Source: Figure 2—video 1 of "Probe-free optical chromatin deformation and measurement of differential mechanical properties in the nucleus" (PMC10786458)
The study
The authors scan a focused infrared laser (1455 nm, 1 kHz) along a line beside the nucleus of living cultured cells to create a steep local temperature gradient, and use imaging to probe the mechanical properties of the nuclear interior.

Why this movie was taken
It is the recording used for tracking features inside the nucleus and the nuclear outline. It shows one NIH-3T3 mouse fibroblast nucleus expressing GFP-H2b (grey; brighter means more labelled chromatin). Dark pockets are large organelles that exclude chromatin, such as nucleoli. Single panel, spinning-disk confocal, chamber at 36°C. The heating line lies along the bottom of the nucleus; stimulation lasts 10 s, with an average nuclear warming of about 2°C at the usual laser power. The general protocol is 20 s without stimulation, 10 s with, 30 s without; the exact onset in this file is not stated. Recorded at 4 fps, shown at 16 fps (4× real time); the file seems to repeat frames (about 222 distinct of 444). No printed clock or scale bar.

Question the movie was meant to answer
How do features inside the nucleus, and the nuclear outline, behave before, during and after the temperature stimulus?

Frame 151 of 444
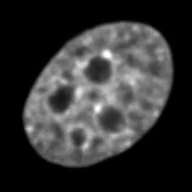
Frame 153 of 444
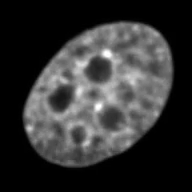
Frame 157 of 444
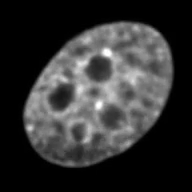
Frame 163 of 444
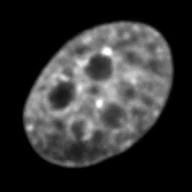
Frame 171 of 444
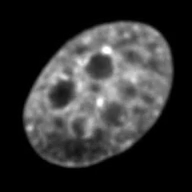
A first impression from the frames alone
Chromocentre shape seems to follow the applied force, while position follows the slower network. Seen: within about 1 s of onset, before most of the displacement, the compact chromocentre dims and smears into a band along the small nucleolus. Some brightness regathers at the base by frames 201-215. By 228-229 the band has mostly gone and a bright round chromocentre is back, although about four-fifths of the nucleolus's displacement remains. If shape simply followed bulk strain, it should have stayed stretched and recovered over seconds. Inference: the dense heterochromatin is sheared against its nucleolus by the instantaneous thermal force and springs back with a short relaxation time of its own, separate from the slow network. Alternatives are recovery of GFP brightness on cooling, a thermally induced focus shift, or a change in the section.

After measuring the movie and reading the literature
Chromocentre smear is two bodies; rebound cause unsettled
In one heated nucleus a bright DNA clump beside a small nucleolus dims and partly brightens again within a second of heat-off, but the "smeared band" is largely a separate patch that was there before heating, and whether the quick rebound is optical or mechanical is not settled.

Does heterochromatin beside a nucleolus deform with the thermal force and spring back on its own clock? The decisive tests, focus control, fast z-stacks and fixed nuclei, are missing: my focus measures failed. What follows rests on one chromocentre here and one in Figure 1 video 1.

Seen: heat starts at image 151 and ends before 227. The chromocentre dims at once and keeps dimming for about two seconds while moving some 20 px. Within a second of heat-off its raw peak rises 12.5%, with about 70% of displacement remaining.

The smear is not what it seemed. In a view moving with the nucleolus, the chromocentre stays at the base, and the band is a second patch already present before heating, which brightens by 8% at most. As one dims beside the other they read as a streak. Their contrast also begins returning under constant heat, from 0.86 at frame 165 to 1.01 at 211, unlike a shape set by instantaneous force. The band fades over seconds rather than vanishing at 228-229.

The cause of the quick rebound is not settled. For a general warm-zone effect: at least 6 of 7 bright spots 15-40 px from the hot edge brighten (median 11%), and at least 6 of 7 in Figure 1 video 1 (median 13%), while distant spots do not. Against it: this chromocentre sits at the outer limit of that zone and may be one of the seven; spots at 40-70 px do not rise; a rim spot at similar distance rises only 4%; the flank patch beside it does not rise at all; and amplitude above background rises 22%. In Figure 1 video 1 the target rises 19.5%, more than most neighbours. Quenching alone therefore fails. The nucleolar core brightening as the chromocentre dims suggests focus or section change, but the darkest core pixel changes more gradually. I put an optical, axial or density origin at about one half.

Figure 1 video 1 shows one real-looking stretch: 5.0 to 6.8 px at steady width and integrated brightness. It loads more slowly than position (45% against 102% at five seconds) but recovers sooner (52% against 24% within a second). The loading order contradicts the proposed mechanism; the recovery leaves a mechanical possibility open.

The source paper plots this nucleus's displacement, heat-dependent fluorescence, strain by chromatin density and a near-rigid heterochromatin cluster. It does not, in what I read, follow a single chromocentre's shape. The named finding, smear and force-following recovery, is mostly a misread appearance; nothing wider is claimed.

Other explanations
(a) Shape follows instantaneous force (reader), 0.07. FOR: contrast recovers ahead of displacement at heat-off (ratio 52%, amplitude 86%, versus 30%). AGAINST: under constant heat, contrast falls for about 2 s then partly returns; in Fig 1 video 1 length is 45% loaded when position is 102% (5 s).
(b) GFP temperature dependence alone, 0.08. FOR: immediate step at on and off; rim spot -4%/+4%; the paper's mCherry value is 1.3%/C. AGAINST: target step is larger, the flank patch does not rise and the core changes the opposite way.
(c) Thermal-lens/focus shift, untested. FOR: bright and dark features change in opposite senses; ~1% area step in Fig 2e inset. AGAINST: flank patch nearby does not sharpen or brighten; settling takes about 0.5 s.
(d) Axial motion/section change, untested. FOR: spots appear or change near the nucleoli during the episode. AGAINST: no z-data. (b)-(d) combined make up explanation B.
(e) Real stretch and partial elastic rebound of the chromocentre, about 0.22 for the rebound. FOR: Fig 1 video 1, length 5.0 -> 6.8 px, steady width, integrated brightness 1.03. AGAINST: loading slower than displacement; single plane; in the main movie length is no longer than baseline beyond noise late in heating (5.2 versus 4.9, SD 0.25).

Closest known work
PMC10786458 (source; the only paper opened): same stimulus and cells, viscoelastic displacement, strain by density class, near-rigid heterochromatin cluster. What would be left as new is a time course for one nucleolus-bound chromocentre's shape, which this movie does not establish. Not opened, abstract openings only: PMC7163299 (mouse heterochromatin foci compaction), PMC12359041 (heterochromatin tethering and nuclear mechanics), PMC11988277 (chromocentre compaction and nuclear mechanics). Five searches found no chromocentre shape-relaxation measurement; they match only titles and abstracts.

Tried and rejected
Threshold centroid lost the small nucleolus and stuck on the upper one; replaced by chained registration. Rim edge measure nan; static-spot widths unstable: no valid focus control. Upper and right chromocentres saturated. Left chromocentre in Fig 1 video 1 hopped between peaks. Most exponential fits to brightness and length were poorly bounded, so fractions recovered are used. The spot survey follows local maxima, which can bias upward; far spots do not rise under the same method (0.952, n=26; 1.002, n=41). Bleaching is slow (mean 51.7 to 49.3).

